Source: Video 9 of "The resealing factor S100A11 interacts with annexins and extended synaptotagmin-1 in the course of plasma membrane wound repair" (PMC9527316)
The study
The authors use a laser to tear the plasma membrane of single cultured human endothelial cells, film the response, and test what the calcium-binding protein S100A11 and its possible partners do in membrane repair.

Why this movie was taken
It tests a mutant S100A11 ("CM") designed to be unable to bind calcium. The cell is an EA.hy926 endothelial cell lacking its own S100A11 (CRISPR knockout) and expressing YFP-tagged S100A11 CM. Left panel: YFP-S100A11 CM (cyan). Right panel: the same field showing FM4-64 (red fire colours), a dye in the medium that does not cross intact membrane, enters through an open wound and brightens when it inserts into membranes. The medium contains 2.5 mM calcium. The white triangle marks the wound site at the cell edge. Confocal imaging, 1.56 s per frame, 120 frames; the printed clock (min:s) runs from -00:02 to 03:04, with wounding at 0. Scale bar probably 10 µm, as in the matching figure.

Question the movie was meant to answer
After a laser wound, how does the distribution and brightness of the mutant protein change, if at all, and how much dye enters the cell, where and for how long?

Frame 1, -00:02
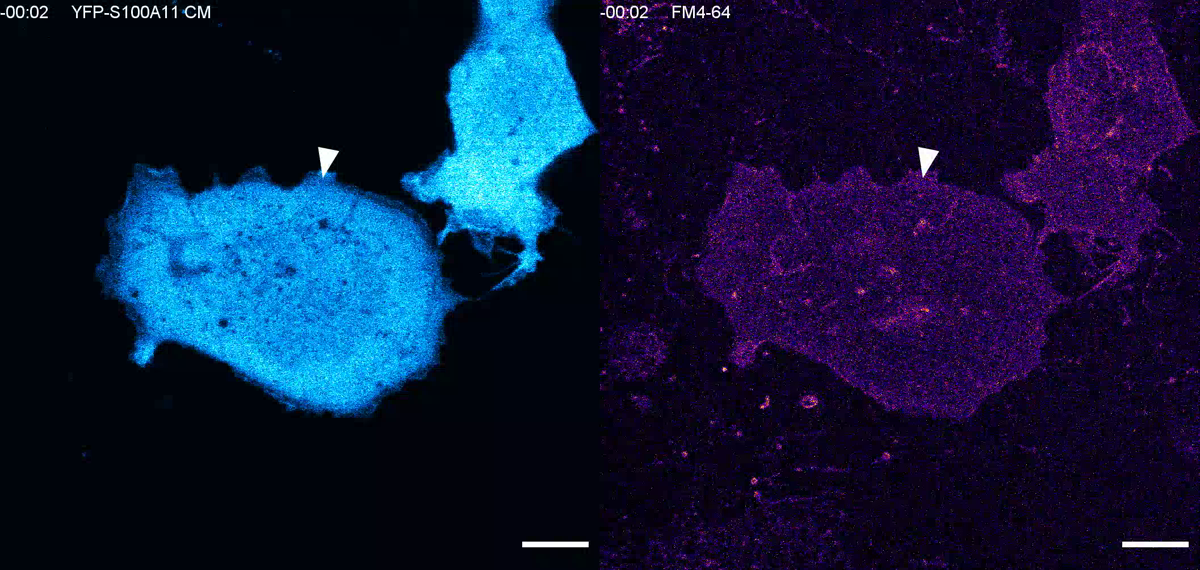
An endothelial cell survives tears in its plasma membrane by using the danger signal itself: calcium is millimolar outside and roughly 100 nM inside, so a hole lets calcium rush in and switches on calcium-binding proteins near the wound. S100A11 is one of these, a small EF-hand dimer. In other work, calcium exposes a surface on it that binds partners such as annexin A2, and a calcium-binding mutant pairs poorly with annexin A2 but still associates with annexin A1 (PMC10988696). Annexins bind negatively charged phospholipids and can link membranes while the cortical actin is remodelled. This cell lacks its own S100A11 and carries only a version designed not to bind calcium, so the wound will test whether that protein can still respond, while FM4-64 reports how far the membrane stays open.

Before wounding, the cell is spread and intact. The mutant fills the cytoplasm diffusely, dimmer in the thin marginal protrusions and excluded from small round spots, probably vesicles or other organelles. It shows no enrichment at the marked edge, as expected for a soluble, unrecruited protein. FM4-64 gives only a faint signal over the cell and a few internal spots, probably dye taken up by endocytosis, with no bright entry at the target site. The adjacent cell also expresses the mutant and offers an unwounded comparison.

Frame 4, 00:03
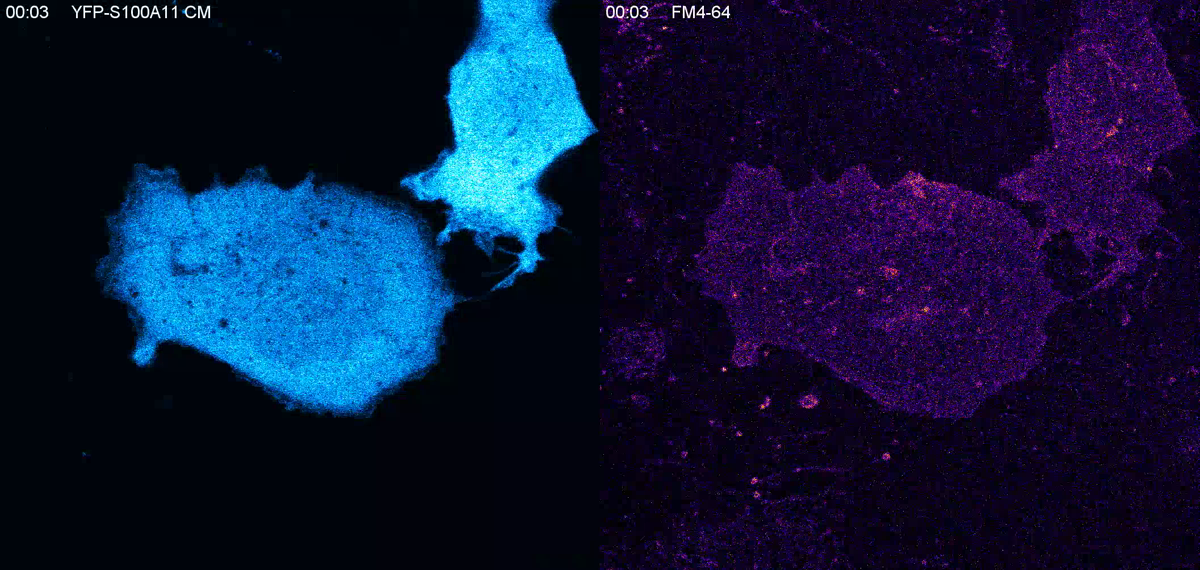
The laser has opened the plasma membrane, and the cell now has a local leak. By 00:01 FM4-64 brightens at the marked edge, and by 00:03 it forms a grainy patch reaching a short way into the cytoplasm, as expected if dye enters through the hole and inserts into the torn rim and nearby internal membranes. Calcium should be entering by the same route, though nothing here reports it directly.

The mutant S100A11 does not gather at the wound. Instead, the small protrusion there loses about half its signal at 00:01 and partly refills by 00:03, as expected if the laser bleached protein that neighbouring cytoplasm then replaced. A narrow strip beside it goes dark and stays dark while FM4-64 marks the same place, so this is probably the injury itself, where damaged membrane excludes cytosol. The cytoplasm behind dims too, and the whole wounded cell becomes about a tenth dimmer while its neighbour stays as bright, so soluble protein is probably escaping through the hole. The rest of the cell keeps its spread shape, so damage is confined so far, but three seconds is too early to judge resealing.

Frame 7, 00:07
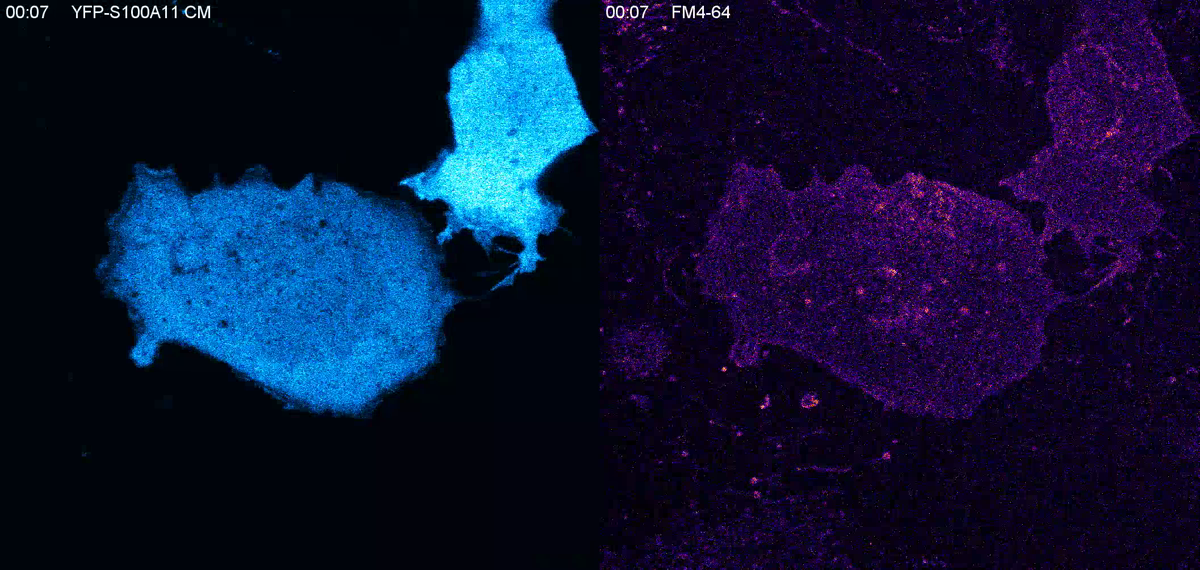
The wound is still leaking, and the cell is losing its soluble S100A11 mutant. Protein signal falls steadily through the whole wounded cell between 00:03 and 00:07, while the neighbour under the same illumination stays bright. The margin farthest from the wound remains brightest, so the gradient fits a small diffusing protein draining toward the hole. The protrusion at the wound finishes its brief refill by about 00:04 and then joins the general decline. Bleaching can therefore explain part of the first local loss, but not this continuing fall across the cell. Swelling, or quenching of YFP by acid or chloride entering the cell, could add to it.

FM4-64 now extends deeper behind the torn edge as scattered bright grains, suggesting that incoming dye is inserting into internal membranes, probably vesicles or ER. Most of the cytoplasm still stains little, perhaps because membranes near the hole capture dye first.

The mutant forms no ring or cap at the wound, as expected if recruitment needs calcium binding; only the dark strip beside the protrusion marks the place. Nothing yet indicates resealing.

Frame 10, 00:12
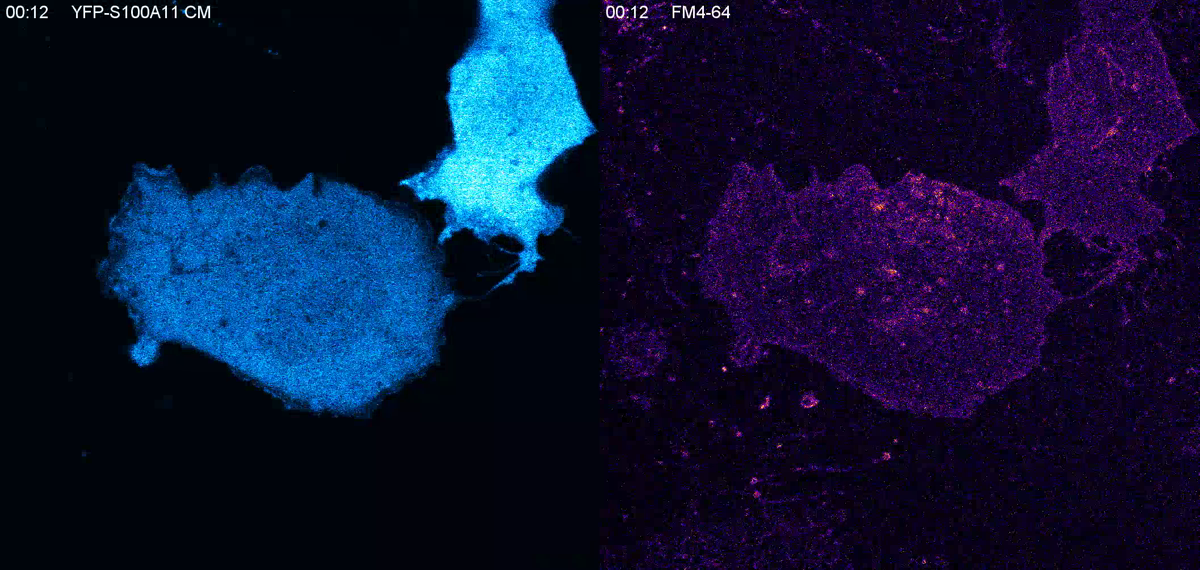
The cell is still losing its mutant S100A11, so the hole has probably not resealed by 12 seconds. The protein dims a little in each successive frame across the whole wounded cell while the neighbour holds its brightness, and the margin opposite the wound stays brightest. That persistent gradient supports continued drainage through the cytoplasm rather than a single bleaching event. A dimmer oval is becoming easier to see in the cell's interior, probably the nucleus, whose protein content seems to differ from the surrounding cytoplasm.

FM4-64 grains become somewhat denser behind the torn edge, but the labelled zone hardly advances. Membranes there are probably still capturing dye, although dye already inside could also be redistributing. The cell keeps its outline, so the leak has not yet caused collapse or visible retraction. The mutant still forms no cap at the wound, even though calcium has presumably had ample time to enter.

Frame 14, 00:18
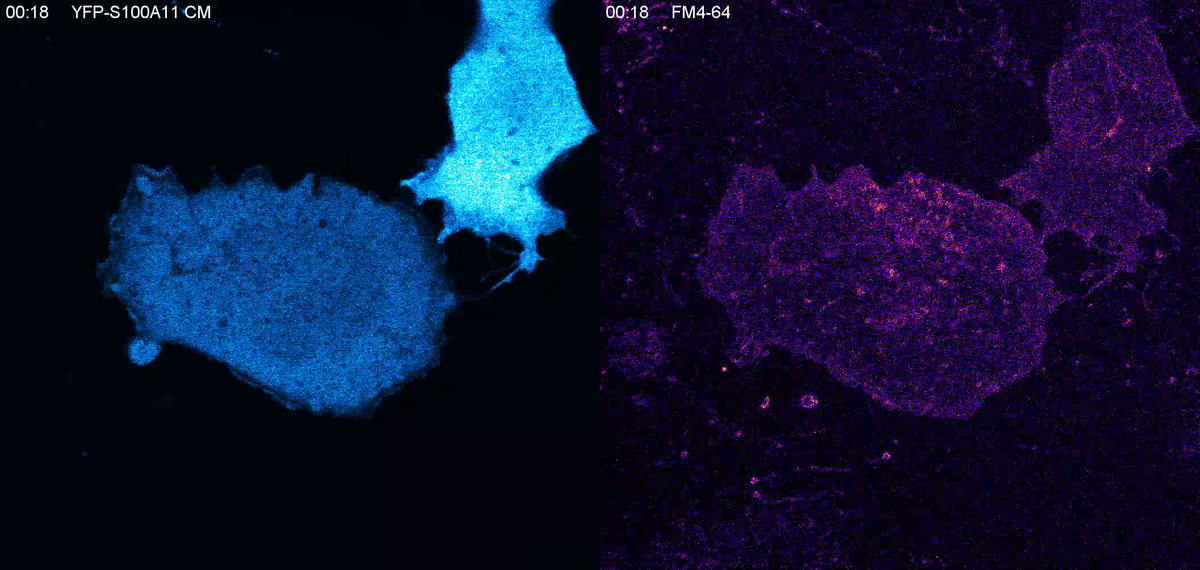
The cell is still open and draining. The mutant S100A11 keeps dimming through the wounded cell at 18 seconds, while the neighbour stays bright. The loss is gradual, and the contrast between wound side and far margin has become shallower, as expected when a small soluble protein mixes through the cytoplasm while it leaks out.

Far from the wound, a small knob at one corner of the cell has rounded into a bleb. Blebs form where pressure pushes out membrane that has let go of the actin cortex; calcium-driven contraction, cortex breakdown or osmotic swelling could each be responsible here. The bleb now looks brighter than the adjacent cytoplasm, probably because a narrow neck slows its exchange with the draining cell, or because it is thicker, rather than because the mutant is recruited there.

FM4-64 is still densest behind the torn edge, but staining also rises slightly in the cytoplasm roughly 10 to 20 µm from the wound. The neighbour dims a little in this channel over the same seconds, so the rise belongs to the wounded cell and supports continued dye entry. The far margin has hardly gained any. The mutant still forms no cap.

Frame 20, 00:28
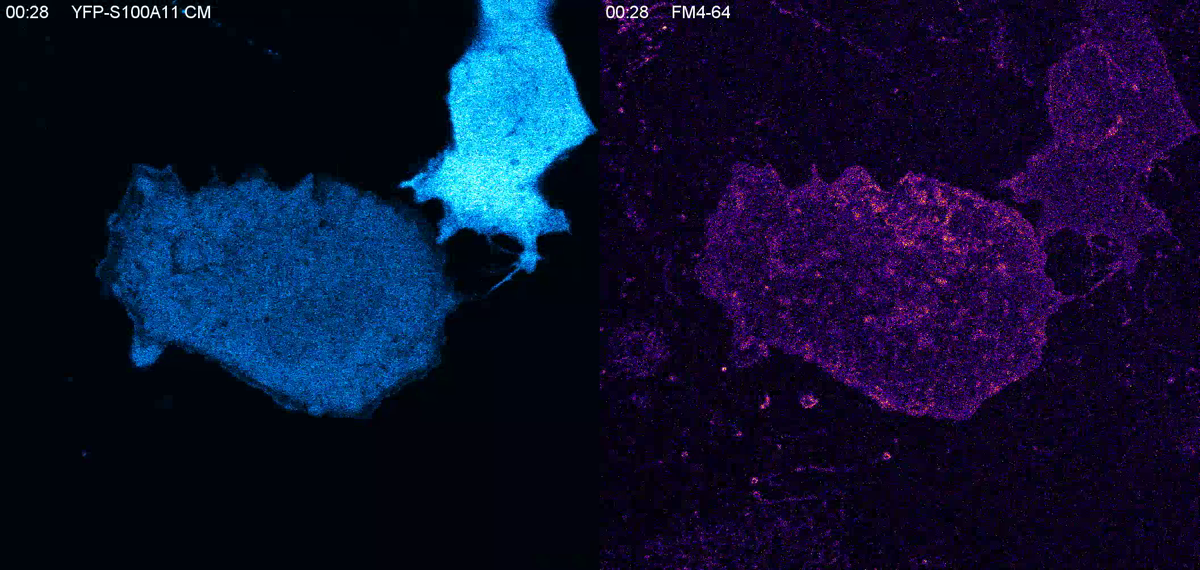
The wound still appears open at 28 seconds: the cell keeps losing mutant S100A11 while the neighbour stays bright. The loss is slowing and nearly uniform away from the injury, as expected once protein mixes through the cytoplasm almost as fast as it leaks out. At the wound, the dark strip beside the protrusion spreads sideways into a dim patch, so the damaged or membrane-crowded area is growing.

Dye entry is now better supported than at 00:18, because FM4-64 rises in the wounded cell, including its far margin from about 00:20, but not in its neighbour. Grains merge into denser patches behind the torn edge, and weaker staining appears deeper and along the opposite margin. Incoming dye is probably labelling more internal membranes, perhaps ER and vesicles, although labelled membrane could also be moving inward.

The bleb shrinks into a blunt lobe with a broader base, as the cortex perhaps reassembles or pressure drops. Its protein signal falls with that of the cell but stays about a quarter brighter than the adjacent cytoplasm. Exchange through the broader base should have erased a delay, so the lobe is more likely thicker or poorer in organelles. The mutant still forms no cap at the wound.

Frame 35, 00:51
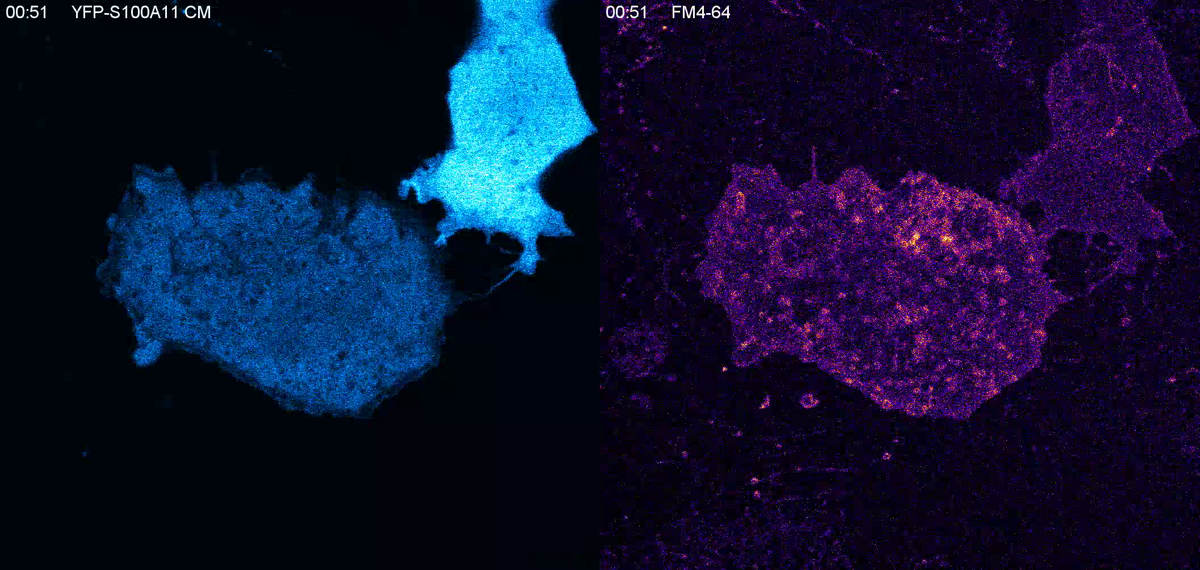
The wounded cell's margin at the injury is losing its cytosol while internal membranes reorganise. From about 00:34 to 00:40 the mutant S100A11 signal empties from a band of cell edge around the wound, leaving clefts and small islands of cytoplasm, and this depleted area reaches roughly 40 µm² by 00:51. FM4-64 brightens in the same band, and two dense clusters form at its inner border. Membrane may be massing there, as in vesicle-based patching, and walling off or displacing cytosol; local swelling, thinning or tearing could look similar.

Across the rest of the cell, but not in its neighbour, FM4-64 changes from fine grains to larger, separate spots, some ring-like, and more dark round gaps appear in the mutant's signal. Vesicles are probably swelling or fusing, or the ER is fragmenting, as raised cytosolic calcium causes in other cells (PMC2668765). Such compartments would exclude cytosolic protein while their membranes take up dye.

Mutant loss has slowed abruptly since about 00:25 with much protein still inside. A hole that kept its early size should have gone on draining it, so the opening has probably narrowed for protein, or the remainder is held back. The dye's continued rise argues against a complete seal, though membrane clustering could also concentrate it. The mutant still makes no cap.

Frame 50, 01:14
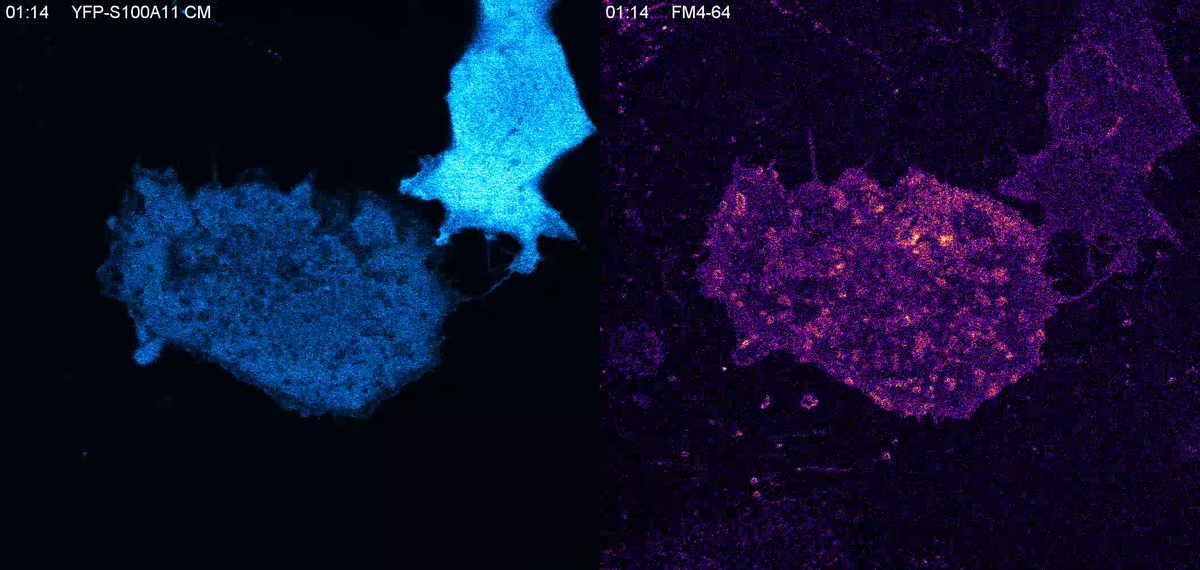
The wounded cell is still vesiculating internally, and a full seal remains doubtful at 01:14. Dark gaps in the mutant's cytoplasmic signal become more numerous and distinct, while FM4-64 outlines more small rings across the cell, including along the margin far from the wound. Together these fit swelling vesicles or fragmenting ER that push cytosol aside while dye labels their membranes. Organelle membranes probably respond cell-wide to lasting calcium or osmotic stress, though neither is measured here.

From about 00:54, a broad interior zone gradually dims in the mutant signal relative to the surrounding cytoplasm. Crowded compartments probably displace cytosol there; local thinning is another possibility.

Overall mutant loss is now small, so the hole may have narrowed, or the remaining protein may be partly trapped or bound. FM4-64 still rises modestly in this cell but not its neighbour, which favours a residual leak, although redistribution of dye already inside could contribute. The densest dye clusters stay behind the wound, yet the mutant does not gather around them, and the cell keeps its outline.

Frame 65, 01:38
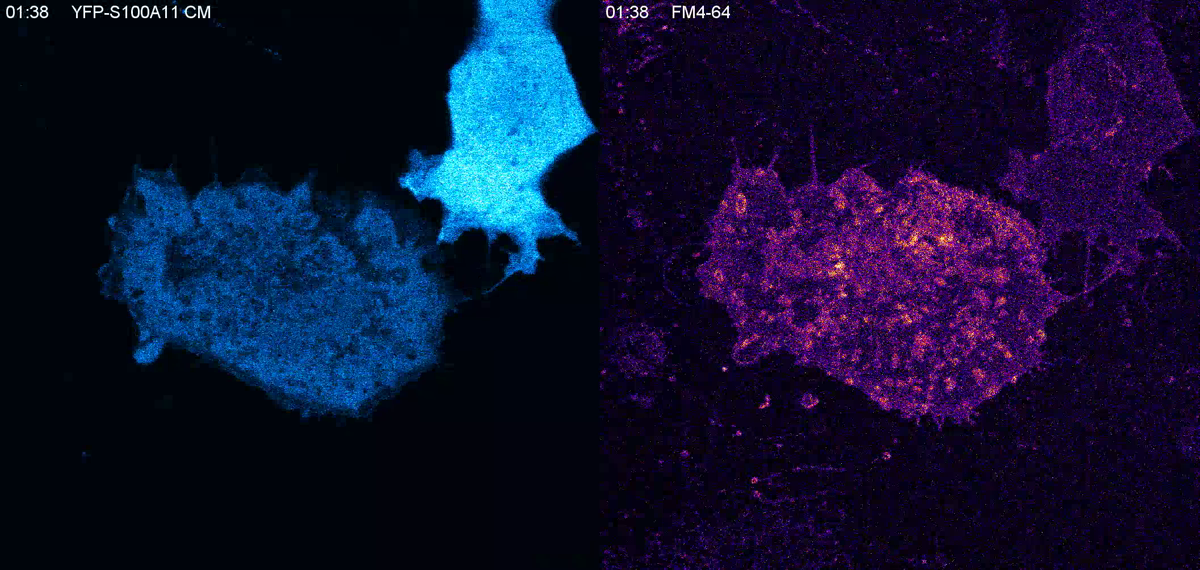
The wounded cell keeps taking up or concentrating dye and rearranging its internal membranes, and the process is no longer centred on the wound. A second dense FM4-64 cluster, faint at 01:14, brightens strongly deep in the cell, almost 20 µm from the torn edge, while the clusters behind the wound gain little. This weakens the idea that dense clusters mark a wound-specific patch. Membranes are more likely clumping or fusing wherever calcium or osmotic stress persists.

In the mutant's signal, neighbouring dark gaps seem to merge into irregular clefts around the dim interior zone, and the depleted band at the wound keeps widening, as expected if swollen compartments crowd together and exclude cytosol.

Short FM4-64-labelled spikes appear along the margin opposite the wound. They reach beyond the edge the cell had before wounding, and that edge has barely moved, so they are less likely to be fibres left by retraction than new filopodia-like projections; a small focus change could add to them.

The mutant's brightness is now level, but FM4-64 keeps rising in the wounded cell at nearly the same pace as before and not in the neighbour. A narrowed hole that holds back protein but passes dye would explain this, as would redistribution of dye already inside. The mutant still forms no cap.

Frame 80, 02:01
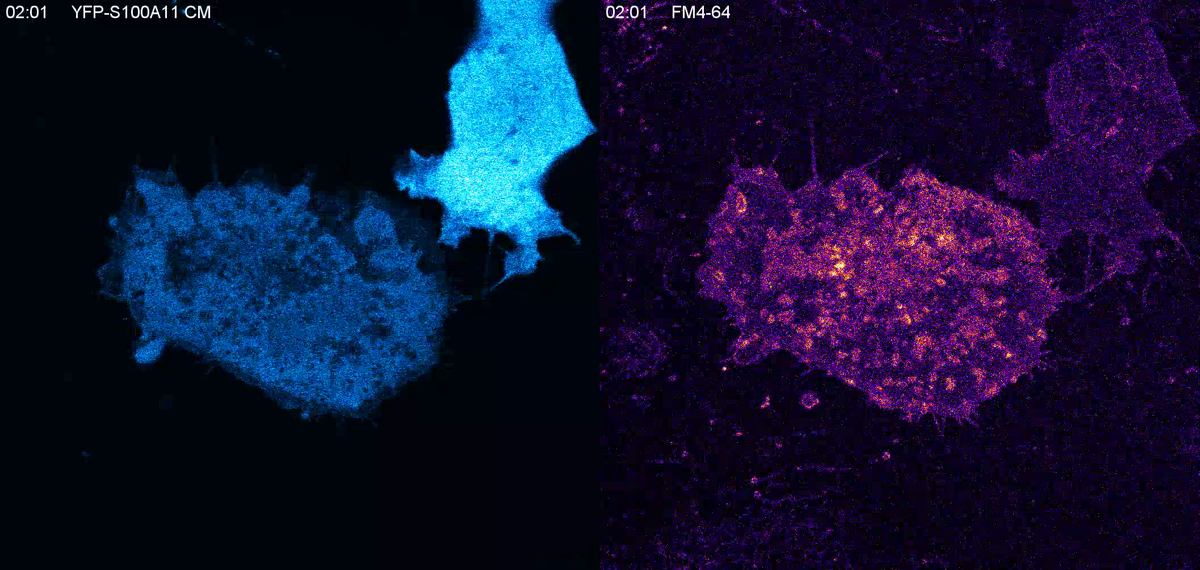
The wounded cell's organelles keep swelling or fusing, although little more of its cytosolic protein is being lost. Gaps in the mutant S100A11 signal gradually widen and sharpen between 01:38 and 02:01. Near the wound, clefts isolate islands of cytoplasm, while FM4-64 spots across the cell become plumper and more crowded. Enlarging compartments probably push cytosol aside as their membranes carry dye, continuing the cell-wide response to calcium or osmotic stress. A smoother area with few gaps stands out below the dim interior zone and may be the nucleus, which would exclude such vesicles.

The mutant's overall brightness is nearly level, still far below the neighbour's, while dye staining creeps up only in the wounded cell. A narrowed hole could produce this mismatch by passing the small dye more easily than the tagged protein dimer, but retained protein and merging of stained membranes could too. The mutant still shows no cap at the wound or around the dye clusters.

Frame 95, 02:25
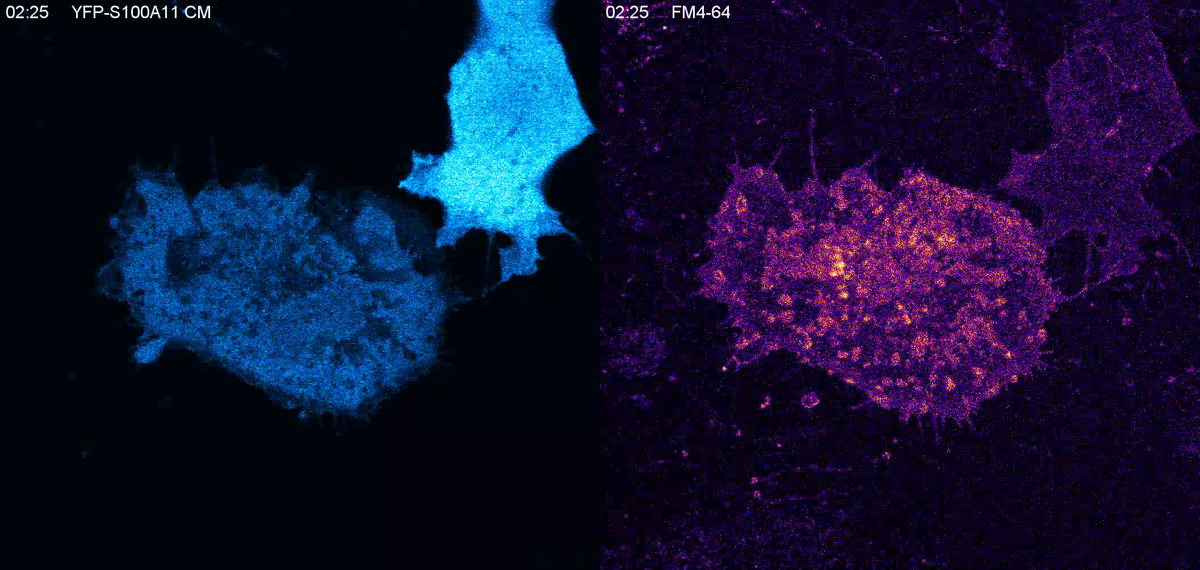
The wounded cell no longer loses measurable mutant S100A11, but its membranes are still gaining FM4-64. From 02:01 to 02:25 the protein stays level against the neighbour, while dye staining rises more slowly than before, mostly in the dense interior membranes and around the wound; the far margin has stopped gaining. This fits a hole that is small or closing, or a supply of unlabelled membrane that is running out, and redistribution of dye inside the cell could produce the same late rise.

FM4-64 spots become rounder and more separate, as expected if membrane compartments swell or fuse, while a large elongated ring at the far end of the cell keeps its shape, so not every compartment is changing. Near the wound, islands of cytoplasm shift and partly rejoin as the clefts between them change shape, so the clefts are probably deformable compartments rather than fixed tears. The smooth oval below is more clearly edged by gaps, strengthening its reading as the nucleus.

The neighbour reshapes its protrusion from knobby to pointed, showing active edge remodelling, whereas the body of the wounded cell's margin barely moves. The mutant still forms no cap.

